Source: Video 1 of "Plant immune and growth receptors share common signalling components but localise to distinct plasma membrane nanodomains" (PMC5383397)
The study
The authors use live-cell imaging, particle tracking and co-localisation analysis to compare how two receptor kinases, the immune receptor FLS2 (which senses bacterial flagellin) and the steroid hormone receptor BRI1, are organised in the plasma membrane of leaf epidermal cells.

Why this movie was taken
It is part of the basic description of FLS2 in untreated cells; a companion movie shows BRI1. It shows an epidermal cell of an Arabidopsis seedling cotyledon expressing FLS2-GFP under its own promoter, without added ligand. Variable angle epifluorescence microscopy, a TIRF-like method, images a thin layer at or close to the plasma membrane. Single channel, single panel; colours code GFP intensity (dark blue/purple low, yellow/white high). The authors processed their displayed time series with a spot-enhancing filter, equalised them over time and contrasted them, so absolute brightness should be read with caution. 250 frames, 0.5 s each, about 2 min; clock printed in seconds. Scale bar 5 µm.

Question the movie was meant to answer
How is FLS2-GFP distributed at the cell surface, and how, if at all, does its signal move or change over time?

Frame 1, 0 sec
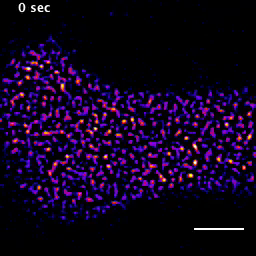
The epidermal cell is displaying FLS2 across its surface as a dense mosaic of small receptor clusters, the resting state of a cell waiting for bacteria. FLS2 spans the plasma membrane: its leucine-rich repeats face the cell wall, where they can bind the flagellin peptide flg22, and its kinase domain faces the cytoplasm. From other work, flg22 draws in the co-receptor BAK1, and signalling through kinases such as BIK1 triggers an oxidative burst and defence gene expression. Turgor presses this membrane against the wall, which can restrict the receptors' lateral movement, while secretion and endocytosis renew the pool.

No ligand has been added, so the movie probes how unstimulated receptors are arranged and whether they stay put. FLS2-GFP fills the imaged part of the cell with hundreds of foci, many near the resolution limit, so each could hold several receptors. Some are much brighter than their neighbours, probably because they contain more FLS2, and others join into short chains. I see no obvious large-scale polarity; the signal fades where the membrane probably curves out of the thin illuminated layer. The spot-enhancing filter sharpens foci and suppresses diffuse receptor, and some bright ones could be vesicles just beneath the membrane. One frame cannot reveal mobility.

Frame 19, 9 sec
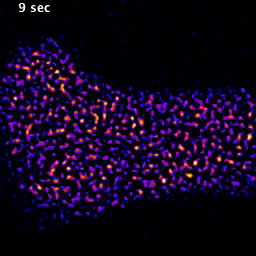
The unstimulated cell is holding its FLS2 clusters nearly in place, the brightest ones most firmly and the fainter mosaic only in part. In the narrower part, several strong foci are still within a few tenths of a micrometre of where they began. In the broad part, an elongated cluster persists throughout, flexing and varying in brightness. Clusters drifting freely in a fluid membrane would probably have scattered further in nine seconds, so something seems to confine them. The cell wall, pressed against the receptors' outer domains, is a likely restraint, with lipid-protein nanodomains or the cortical cytoskeleton as possible helpers.

The fainter mosaic is not simply reshuffling: over nine seconds about 40 to 50% of weak foci are found again at their sites, against roughly 13% expected by chance, compared with about three quarters of the strongest. Much of the apparent turnover already occurs between neighbouring frames, so noise sharpened by the filter probably accounts for it. Some foci do dim or vanish and others brighten, which could reflect receptor exchange, small movements or vesicles passing beneath the membrane. A stable focus also need not contain the same FLS2 molecules throughout.

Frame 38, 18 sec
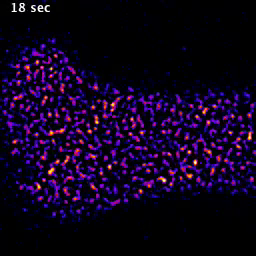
The cell is still holding its strongest FLS2 clusters in place, and the same ones have now persisted for a second nine-second stretch, which strengthens the case for confinement. In the narrower part, several bright foci along the lower side keep both their positions and their spacing. In other work on Arabidopsis hypocotyl cells, FLS2-GFP diffused at about 0.005 µm²/s and a small membrane marker at about 0.06 µm²/s [PMC6601011]. Unhindered at those rates, they would wander roughly 0.6 and 2 µm in 18 s, whereas the clusters that can be followed here shift only about 0.2 µm, so they are strongly restricted.

The elongated clusters behave differently: they stay put but change shape. The curved one in the broad part shortens and straightens within a few seconds, and another toward the lower flank alternates between a continuous streak and two adjacent foci. These are probably neighbouring clusters too close to resolve, with small shifts or fluctuating receptor content changing their outline. Some isolated bright foci disappear without a visible track, which could mean endocytosis, dispersal or bleaching; this movie cannot separate them. FLS2 shows no directed flow or large-scale redistribution.

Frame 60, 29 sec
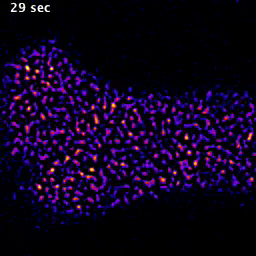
The cell is keeping its FLS2 clusters at fixed sites while the signal at those sites rises and falls. In the narrower part, one strong focus near the lower side dims within about four seconds, yet stays at the same spot through 29 s. A neighbour brightens at about 22 s, stays bright to 26 s and has faded by 29 s, while another is strongest from 25 to 28 s. Because neighbours peak at different times, a general shift in focus or illumination is an unlikely cause. Local receptor exchange, small movements of the membrane, vesicles beneath it or GFP fluctuations are all possible.

Long-lived clusters differ in how well they last. A flat cluster in the broad part, bright at 19 to 20 s, has faded in place to a weak, broken row by 28 s. The curved one nearer the narrowing dims around 22 s but keeps its site and signal to 29 s, and the elongated one farthest along the narrow part also persists, changing tilt and briefly splitting in two. Fading without a visible track fits dispersal, internalisation or bleaching equally well. The lasting positions still favour confinement, probably with the cell wall contributing.

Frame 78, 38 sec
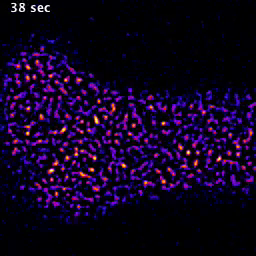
The cell is keeping its FLS2 clusters anchored while their signal fluctuates, sometimes reversibly. The long-lived focus along the lower flank of the narrow part brightens by about 40% between 31 and 32 s and is back near its earlier level by 33 s, all on the same spot. Such a return is not what bleaching would produce; receptor exchange, slight axial movement, a vesicle briefly beneath the site or GFP fluctuations could. A focus near the start of the narrow part stays strong in place from 29 to 38 s, and its small second-by-second dips are no larger than ordinary frame-to-frame scatter.

Farther along, two strong neighbouring foci are bright together around 34 to 36 s and keep their positions and spacing; by 38 s one of them has weakened a little. The elongated cluster where the cell narrows also persists, with a flare around 34 s.

In other work, FLS2-positive endosomes were counted about an hour after flg22 [PMC3873229], so these second-scale changes in untreated cells probably reflect local fluctuations rather than that response. Constitutive trafficking could still contribute, but I see no vesicle departing or cell-wide redistribution.

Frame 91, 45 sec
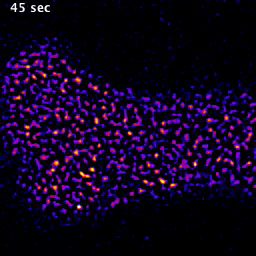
The cell keeps the sites of its FLS2 clusters fixed while the signal at each site rises and falls on its own schedule. In the narrow part, one strong focus fades over about three seconds, from 39 to 42 s, without a visible track, leaving weaker signal on its site. A neighbour about a cluster spacing away holds its position from 38 to 45 s. The elongated cluster farther along dims from about 40 s but its site remains occupied.

Other sites gain signal: the long-lived focus at the lower flank of the narrow part dips at 38 to 39 s and has recovered by about 41 s, joined by a neighbour at 44 to 45 s, and one near the lower margin of the broad part brightens from about 43 s. A slight axial shift could brighten a focus near this curved margin, but receptor recruitment or a vesicle beneath the membrane could too.

In other work on FLS2-GFP, plasmolysis, weakening of the wall, or loss of actin filaments or microtubules each made the receptor diffuse faster [PMC6601011]. Wall and cytoskeleton could therefore both contribute to the restraint seen here, though this movie does not test it.

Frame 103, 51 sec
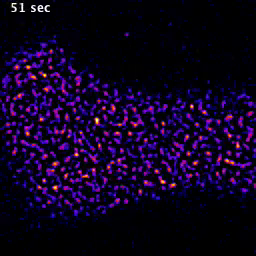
The cell is keeping its long-lived FLS2 clusters at fixed sites, while one site shows how quickly signal can leave. At the lower margin of the broad part, the focus that had strengthened from 43 s dims from 48 s, then drops into the mosaic within about a second near 50 s, without a visible track. Weaker signal had been present there since about 29 s, so this is the loss of a site occupied for some twenty seconds, with a bright phase of about six. Dispersal or internalisation of a cluster could explain it; so could a vesicle leaving from beneath, or a small local axial shift at this curved margin.

By contrast, the three strong foci along the lower flank of the narrow part keep their spacing throughout, so general focal drift is unlikely. Farther along, one site shows brief peaks at 46 and 50 s beside a neighbour that remains; peaks this short are hard to separate from GFP blinking and filtered noise. Toward the upper flank, another focus strengthens in place at 48 s and stays strong. FLS2 still shows no directed flow.

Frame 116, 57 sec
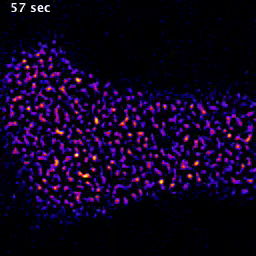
The cell is holding its established FLS2 clusters in place through nearly a minute, while their apparent receptor content changes without travel. In the broad part, one strong focus is present from 51 to 57 s and moves by no more than about its own width. Another, lower down, flares at 55 s, weakens at 56 s and returns by 57 s at the same site, again too reversible for bleaching alone.

Nearby clusters reshape where they sit: one turns from lying flat to standing upright, and another strengthens and lengthens, probably as unresolved neighbours change their relative signal. Several clusters in this area brighten within the same few seconds, so a small local shift of the membrane in the illuminated layer is harder to dismiss here than in earlier intervals.

Along the lower flank of the narrow part, the adjacent pair keeps its spacing although one member dims, whereas an elongated cluster farther along is no longer distinct by 57 s.

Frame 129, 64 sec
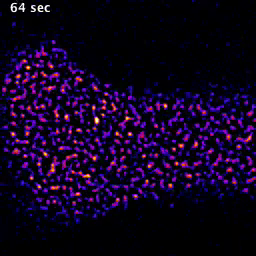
The cell is still holding individual FLS2 clusters at the same sites past one minute, and one site even regains its signal. In the broad part, the strong focus noted earlier weakens at 58 to 59 s, recovers by 61 s and is at its brightest at 63 to 64 s, all within about its own width. Receptors could be leaving and rejoining a lasting membrane site there, though GFP blinking or slight axial movement is also possible.

Lower down, a flat cluster splits into two foci by 59 s, then concentrates its signal into one by 63 s before weakening, while the focus above it stays bright. This partly independent timing weakens the case for a shared local membrane shift, raised in my last note. Another focus nearby strengthens around 61 to 62 s and persists, whereas a bright one has faded into the mosaic by 64 s.

Along the lower flank of the narrow part, both members of the adjacent pair have weakened, one from about 58 s and the other over 59 to 62 s, although their sites keep some signal. I see no directed transport.

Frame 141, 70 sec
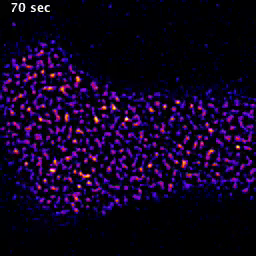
The cell is keeping its FLS2 sites in place while signal fades at some and builds at others only a few cluster widths away. Near the start of the narrow part, two bright neighbouring foci weaken from about 66 s and have merged into the mosaic by 70 s, with no visible tracks. Over the same seconds, a cluster toward the upper flank strengthens in place, peaking near 69 s. Another nearby dims, then becomes bright again at 70 s on its original site. These opposing changes make a shared focal shift unlikely, although local membrane movement, GFP fluctuations and filtering remain possible alongside receptor exchange.

The upper-flank focus, one along the lower flank and the strong one in the broad part all hold their positions. Farther along the narrow part, a cluster strengthens by 67 s and stands more upright by 70 s, probably as unresolved neighbours change relative signal. Dispersed, confined receptors could let the resting cell detect flagellin wherever it arrives, but this movie does not test that function.

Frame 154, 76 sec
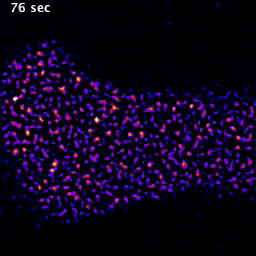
The cell is building up FLS2 signal at one site while its older clusters stay where they were. In the broad part, far from where the cell narrows, a site that was already occupied and had brightened at 66 to 69 s dips at 70 s, strengthens again from 73 s, becomes one of the brightest by 74 s and remains so at 76 s, without a visible track leading to it. Because the same site lost and regained signal, receptors gathering from the surrounding membrane at a lasting domain seem likelier than one vesicle arriving there for the first time. Supply from a vesicle below remains possible, but the focus stays compact, so a fusion would require rapid trapping of the released receptors.

The strong focus nearer the narrowing persists throughout, and the close pair lower down keeps its positions while the relative brightness of its members changes. Meanwhile, a flat cluster condenses to one dominant focus around 73 s, lengthens again and then weakens, as expected for unresolved neighbours with fluctuating signal. The bright site near the start of the narrow part has faded again. There is still no directed flow.

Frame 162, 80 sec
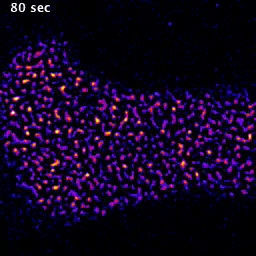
The cell is retaining its FLS2 clusters at their sites, and the focus that built up in the broad part has proved more than a momentary flare. It stays compact and bright to 80 s, while a separate neighbour brightens. That persistence fits receptors held at a membrane site; a vesicle lingering beneath it remains possible.

The strong focus nearer the narrowing also persists. Lower down, the close pair looks almost merged at 77 s but is two foci again by 78 s, and its upper member lies flatter by 80 s. Such rapid, reversible joining is better explained by unresolved neighbours with fluctuating signal than by lasting fusion.

At the lower margin, a focus lengthens into a streak at 77 to 78 s and has shortened by 80 s. In the upper lobe, individual clusters brighten and dim in place, but the share of bright signal there does not change abruptly, so nothing points to the membrane shifting as a whole. I see no directed transport.

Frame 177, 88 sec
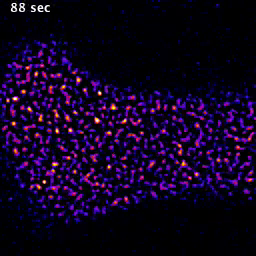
The cell is keeping FLS2 signal on established membrane sites, and most second-by-second flicker there is too small to count as receptors leaving. Along the lower flank of the narrow part, a focus peaks at 82 s and again at 88 s, always within about its own width. Between the peaks it drops to a lower level and varies little more than frame-to-frame scatter, but never empties. A neighbour strengthens at 87 s and both are visible a second later. This fits a confined site whose receptor content fluctuates, or two unresolved clusters trading brightness, with GFP blinking and filtered noise contributing. The strong focus just above and the upright pair beyond it keep their spacing.

In the broad part, the focus far from the narrowing stays bright from 80 to 88 s while a neighbour fades after about 84 s, and the established one nearer the narrowing holds its place. Near the start of the narrow part, a thin streak about 1.5 µm long has formed by 86 s and stays, probably a row of clusters too close to resolve. At the upper margin, a focus flashes up at 87 to 88 s without a visible track, so recruitment, arrival from below or slight axial movement are all possible.

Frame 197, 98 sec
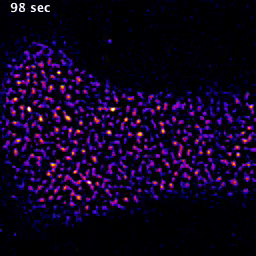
The cell is keeping long-lived FLS2 sites occupied while signal shifts at others, and for about ten seconds several sites read as one line. Near the start of the narrow part, the thin streak already there at 88 s, brightest at its lower end, lengthens to nearly 3 µm by 91 s. It stays put until about 96 s. It then breaks near its middle at 97 s, leaving a separate upper fragment and a shorter lower streak whose brightest focus lies where the streak's middle had been. A travelling vesicle should have moved along it, so a row of neighbouring clusters, perhaps linked by the filter, is likelier; a short tubule beneath the membrane or alignment along cortical cytoskeleton is possible.

Beside it, a strong upper-flank focus brightens from 90 s, then stays bright in place to 98 s. Near the lower margin of the broad part, one focus fades into the mosaic between 89 and 91 s without a track, while another strengthens in place by 96 to 98 s. The focus far from the narrowing has weakened sharply after 90 s on its original site. These opposite changes fit local exchange of receptors, though GFP fluctuations remain possible.

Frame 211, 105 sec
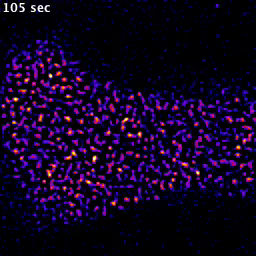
The cell is keeping FLS2 clusters at fixed sites as their signal builds or fades, and spacing is clearest in the narrow part. Farthest along it, two foci one above the other keep their separation from 98 to 105 s. Toward the lower flank, a focus brightens by 99 s, dips at 101 s and is strong again at 105 s on the same site. Its neighbour alternates between compact and flat, probably as unresolved clusters change relative signal.

In the broad part, a focus in the upper lobe builds from about 101 s beside one already present, and another toward the lower margin strengthens over the same seconds. Neither has a visible arrival track, so local recruitment or supply from below is possible. Meanwhile, a bright focus near the narrowing fades by about 101 s. These opposing changes argue against a uniform focal shift, but not against GFP fluctuations or small local membrane movements.

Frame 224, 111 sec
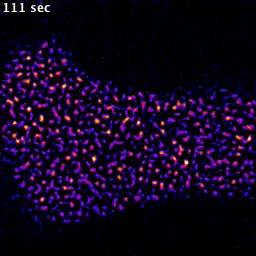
The cell is keeping its FLS2 sites fixed, and at one of them the signal suddenly concentrates. Toward the lower flank of the narrow part, a flat cluster is bright at 105 to 106 s, weakens and looks like two foci around 108 s, then becomes the brightest compact focus in the cell at 111 s, all within about its own length. With no visible approach, this could be receptors gathering, a vesicle arriving from below, or unresolved neighbours and GFP fluctuations; one second of brightness cannot decide. A strong focus just beyond it is gone by 106 s without a track.

In the broad part, the focus nearer the lower margin stays on its site throughout despite dips. Along the upper flank of the narrow part, two foci keep their spacing from 109 to 111 s, whereas the stacked pair farther along has weakened. FLS2 remains confined, without directed flow.

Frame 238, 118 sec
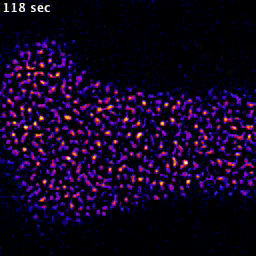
The cell is keeping an FLS2 site that can lose about half of its signal and regain it. Toward the lower flank of the narrow part, the focus that was brightest at 111 s drops sharply by 112 s, stays weak at 114 s, recovers by 115 s and is again among the brightest at 117 to 118 s, within about its own width. This return makes a single passing vesicle less likely than I allowed in my last note. A lasting site exchanging receptors fits better, though GFP blinking and slight axial movement remain possible.

Nearer the lower margin, two neighbouring foci keep their spacing from 114 s while their relative brightness switches between 117 and 118 s. A focus higher up peaks at 114 s and has faded by 117 s without a track.

In the broad part, several sites occupied at 111 s still are, one brightening and another weakening in place. After nearly two minutes, FLS2 shows no directed flow or cell-wide redistribution.

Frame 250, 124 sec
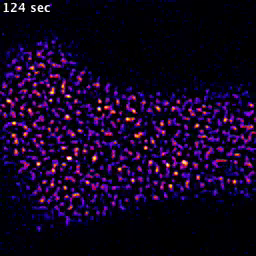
The resting cell ends the movie with its FLS2 still held at separate membrane sites. Along the lower flank of the narrow part, the focus that had recovered by 118 s is the brightest in the cell until about 122 s, loses half its signal by 123 to 124 s and brightens again in the last frame, all on its site. In the broad part, two strong neighbouring foci keep their spacing from 118 to 124 s: both weaken around 120 s, then they recover at different moments and are bright together at the end. A focus near the narrowing dips at 120 s, returns, and is among the brightest by 123 to 124 s on its original site.

Over two minutes, FLS2 forms a dispersed mosaic whose stronger clusters wander little while their signal fluctuates, with no directed flow or cell-wide redistribution. The simplest reading is laterally confined receptors, probably restrained partly by the cell wall. Local exchange or trafficking may alter the signal at each site, but GFP fluctuations and filtered noise also contribute, and confinement of clusters does not show that individual receptors are immobile.

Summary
FLS2 sits in the plasma membrane with its flagellin-binding repeats facing the wall and its kinase in the cytoplasm. In this unstimulated cell it forms a dense mosaic of small foci, roughly 440 at 1.5 per µm², present from 0 to 124 s. Clusters that can be followed shift only about 0.2 µm over 8 to 30 s, probably confined partly by the wall and perhaps by the cytoskeleton.

Their signal is less steady. A site at the lower margin, occupied from about 29 s, brightens from 43 s and empties by 50 s. An already occupied site brightens from 73 s and stays strong to about 90 s. A row reads as one thin streak from 86 to 96 s, then breaks up. One lower-flank site peaks at 111 s, loses half its signal, recovers by 118 s, and dips again at 123 s. Receptor exchange or trafficking could contribute, as could GFP blinking, small axial movements and filtered noise. No directed flow or cell-wide redistribution develops.

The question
The movie answers this partly. FLS2-GFP is distributed as separate foci across the imaged surface, without obvious polarity: average signal differs by only about a tenth between parts of the cell. The filter sharpens that pattern and hides diffuse receptor, so the fraction in clusters is unknown.

The mosaic is laterally stable. Its pattern still correlates with itself at 0.58 after 10 s, 0.36 after 50 s and 0.21 after 120 s, against about zero when displaced, and overall drift is under 0.1 µm. Weak foci are re-found less often than strong ones but well above chance, and cannot be followed individually. Signal changes mainly in place: about a quarter of the variation at lasting sites is frame-to-frame noise, and the rest fades over roughly ten seconds with little coupling between neighbours. What causes those changes, how mobile single receptors are, and whether sites keep the same molecules remain unanswered.

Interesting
1. Some sites stay occupied throughout. A focus in the broad part, near the narrowing, is bright in every frame, and about 5% of positions are bright more than 80% of the time; shuffling the pattern every 5 s leaves none above about half. Confidence in lasting sites is fairly high; whether they mark nanodomains or wall attachments is a guess. Co-image remorins, or plasmolyse the cell.

2. Sites lose and regain signal within seconds (58 to 64 s, 111 to 118 s), suggesting that receptors exchange through a stable site. The fluctuation is clear and exceeds frame noise; exchange is uncertain. Compare fixed cells to measure blinking, and use single-molecule tracking or photobleaching recovery.

3. Neighbouring foci join into streaks, then separate (77 to 78 s, 86 to 97 s). Cortical microtubules or cellulose might align clusters; in other work, depolymerising microtubules or actin speeds FLS2 diffusion [PMC6601011]. Confidence is low, since the filter can link neighbours. Co-image microtubules, measure streak orientation in raw data and repeat after oryzalin.

